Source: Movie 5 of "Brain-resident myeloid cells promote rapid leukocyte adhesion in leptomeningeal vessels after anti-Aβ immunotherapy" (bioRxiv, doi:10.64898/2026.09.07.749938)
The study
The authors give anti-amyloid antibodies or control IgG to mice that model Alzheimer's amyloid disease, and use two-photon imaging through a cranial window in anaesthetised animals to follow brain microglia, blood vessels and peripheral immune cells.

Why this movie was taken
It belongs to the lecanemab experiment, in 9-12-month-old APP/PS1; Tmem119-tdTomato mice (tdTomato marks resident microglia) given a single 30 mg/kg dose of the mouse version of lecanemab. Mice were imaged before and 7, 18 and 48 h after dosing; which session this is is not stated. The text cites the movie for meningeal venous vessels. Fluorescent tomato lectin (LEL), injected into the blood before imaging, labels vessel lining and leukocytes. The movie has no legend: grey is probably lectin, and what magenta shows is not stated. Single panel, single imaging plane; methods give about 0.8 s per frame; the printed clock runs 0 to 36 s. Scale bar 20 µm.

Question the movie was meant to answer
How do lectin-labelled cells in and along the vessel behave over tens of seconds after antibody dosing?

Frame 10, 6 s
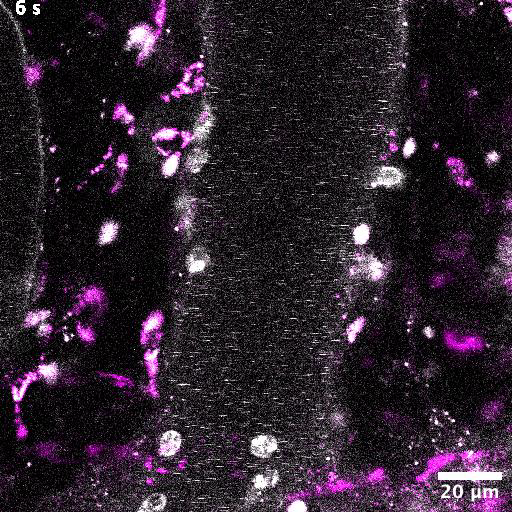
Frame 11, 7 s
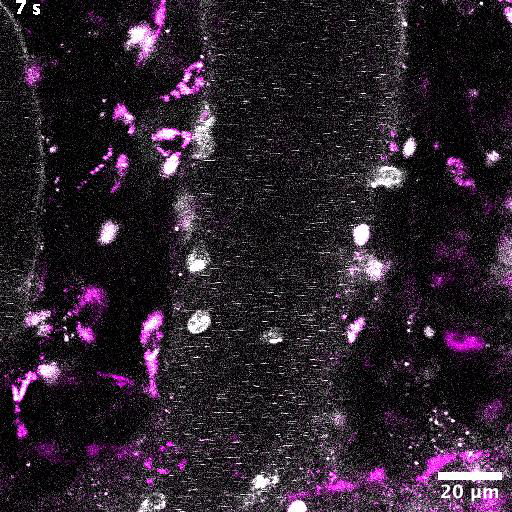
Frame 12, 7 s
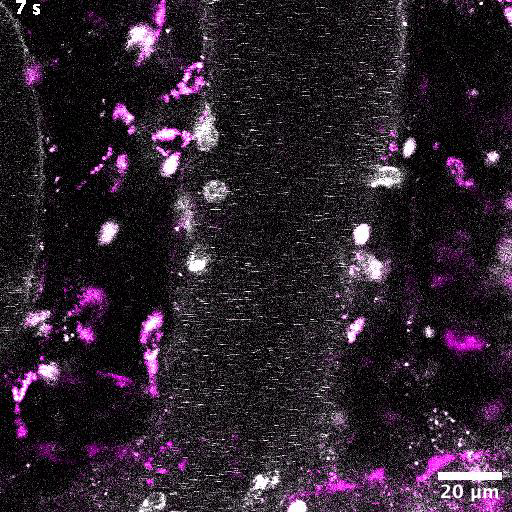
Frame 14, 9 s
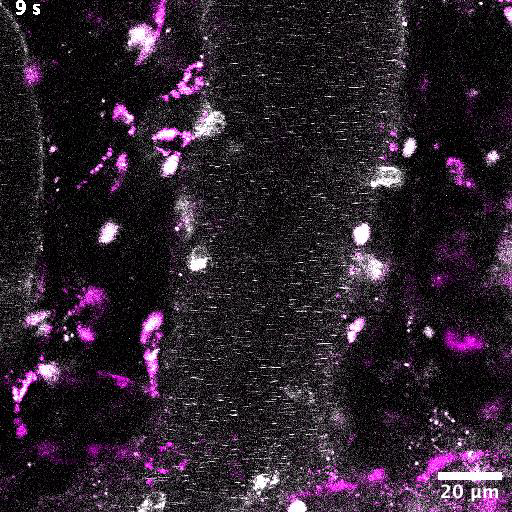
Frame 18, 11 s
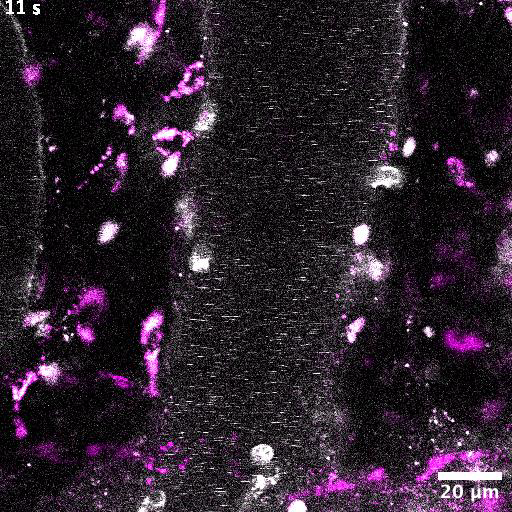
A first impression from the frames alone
Arriving leukocytes repeatedly brake just downstream of an adherent pair, then slide past a second adherent cell. Frames: whole lectin-positive cells appear or slow on this one stretch at 6-7 s, 7-9 s, 21-24 s and 25-26 s, moving only about 3-15 µm/s. A further whole cell sits there at 36 s. Probable incoming links are roughly 60-85 µm/s. Slowing is first seen in the lee of the held pair, and the slow cells then overlap the lumen side of the crescent cell. Established: selectin bonds, and capture by already adherent leukocytes (secondary tethering), can both slow cells. Inference: adherent cells may create the site, through a low-shear wake or by direct capture, rather than a patch of activated endothelium acting alone. If so, recruitment could reinforce itself. The 0.7 s scan interval leaves the fast links uncertain.

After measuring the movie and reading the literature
Passing leukocytes brake at one vein-wall stretch
In one brain-surface vein after anti-amyloid antibody, four of seven traceable white cells arriving at roughly 80-140 µm/s dropped to about 3-7 µm/s on one short wall stretch beside attached cells, but this 36-second movie cannot say whether the attached cells or the vessel wall does the braking.

The cause of the braking is untested: flow was not mapped, no adhesion molecule was labelled, and the attached pair never leaves, so position and cause are confounded. What is seen is that leukocytes brake on one short stretch of the left vein wall.

Cells enter at the bottom and speed up along the margin. Of seven with follow-up, four (A, B, E, G) slow on the stretch between an attached pair and an attached crescent-shaped cell; three (C, D, F) do not, and an eighth (H) arrives in the last frame. Arrival steps are 60-89 µm/s as drawn and about 80-144 µm/s after correction for scanning. A and E then move at 3-6 µm/s, G at 5, and B at 7 then 16.

Are the slow cells the fast ones? A fast left-stream cell precedes each of five slow onsets by one frame, though such frames are 8 of 53 (p 2e-5, classes chosen after viewing). Independently, a cell moving against the scan is flattened in a single frame: E, G and H change from flat (0.67-0.74) to tall (1.29-1.35). A changes weakly and B goes the wrong way. So three of seven are convincing.

The site is discrete along the mid-margin: 15 slow steps there and none at y 200-300 or beyond the crescent, where spiked-in cells were detected 38-40 of 40 times. It is not unique: 20 slow steps lie at the bottom of the field. The attached cells also creep 4-7 µm.

Onsets lie 0.6-19 µm beyond the pair, which fits a wake or direct capture. Evidence goes against that as the preferred reading: about 40% of the margin is equally close behind a left-margin attached cell; held and unheld cells do not differ in lateral position (p 0.86); the crescent's lee is empty of slow cells; A and E do not regain speed with distance; and in Movie 4 one fast cell passes attached cells without stopping. An adhesive wall patch holding all these cells is simpler, but also only inferred. Raised ICAM1 intensity and macrophages beside attached cells in veins after aducanumab are compatible with it, not proof.

The paper counts rolling and attached cells; I found no speeds or sites of slowing. Secondary tethering of bystander leukocytes to adherent ones is established. This is a measured instance of ordinary leukocyte capture in a new setting. A decisive test would be fast imaging of the same wall before and after the pair leaves, with flow tracers and P-selectin or ICAM-1 labelling.

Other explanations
1. Attached cells make the site by a low-shear wake, then bonds (about 20%). For: position of 5 of 5 onsets. Against: the crescent's lee is empty; speed is constant over 11-16 µm; lateral position at y 316 does not separate held (175, 200, 184, 207) from not held (202, 192, 171), p 0.86, and the cell nearest the wall side, F, was not held.
2. Direct secondary capture by cell-cell bonds (about 10%). For: B and H onset centres are 0.6 and 5.6 µm from the pair's tip, within about one cell radius; cells later overlap the crescent. Against: A, E and G are first seen slow 8-19 µm away. The 0.69 s gap hides the first contact.
3. Wall slant or oblique plane bringing cells into view or to the wall here (about 7%). For: several cells fade as if changing depth; my attempt to trace the wall failed. Against: slow onset follows an in-plane fast arrival.
4. Different cells already rolling at depth (about 3% for all). Against: link test 5 of 5; shape change clear in E, G, H. B alone fails the shape test and could be this.
5. Drift or splicing artefact: not supported at the level tested.

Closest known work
Nearest opened: PMC6527602 (L-selectin review, passages read). Same: bystander leukocytes tether secondarily to already adherent ones by L-selectin/PSGL-1. Differs: bond mechanism, other vessels and in vitro. Left as new: only a measured instance of fast-to-slow capture at one place in a leptomeningeal vein after lecanemab, cause unknown.
PMC13622649 (source preprint, opened by DOI): same rolling and adhesion; no speeds or sites.
PMC9827561 (abstract opening only): uneven endothelial ICAM-1 sets transmigration hotspots; same idea for the wall reading, different step.
PMC5437312 (abstract opening only): L-selectin/PSGL-1 bonds between leukocytes.
From memory, not available in the open collection (guessed ids failed): King and Hammer 2001 on hydrodynamic recruitment; Eriksson 2001 on secondary capture in vivo. Leads only; the first would nearly be the proposed mechanism.

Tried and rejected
My own idea that held cells travel closer to the wall than unheld ones: failed, p 0.86 with 4 versus 3 cells. My first estimate by eye of onset 8-25 µm beyond the pair: measured as 0.6-19.1 µm. Wall tracing from lectin intensity failed, so wall clearance is unmeasured. The automatic crescent-tip reading (y 62) in a check is contaminated by neighbouring wall cells; I used y about 95 by eye. Automatic linking makes false links when two cells are close (f36-38), so fast links are by hand. Movie 4 automatic detection is contaminated by flow streaks and its print stopped at frame 50; later frames judged by eye. Other attached cells gave no replicate: few arrivals pass the right-hand one and the bottom one is at the image edge.

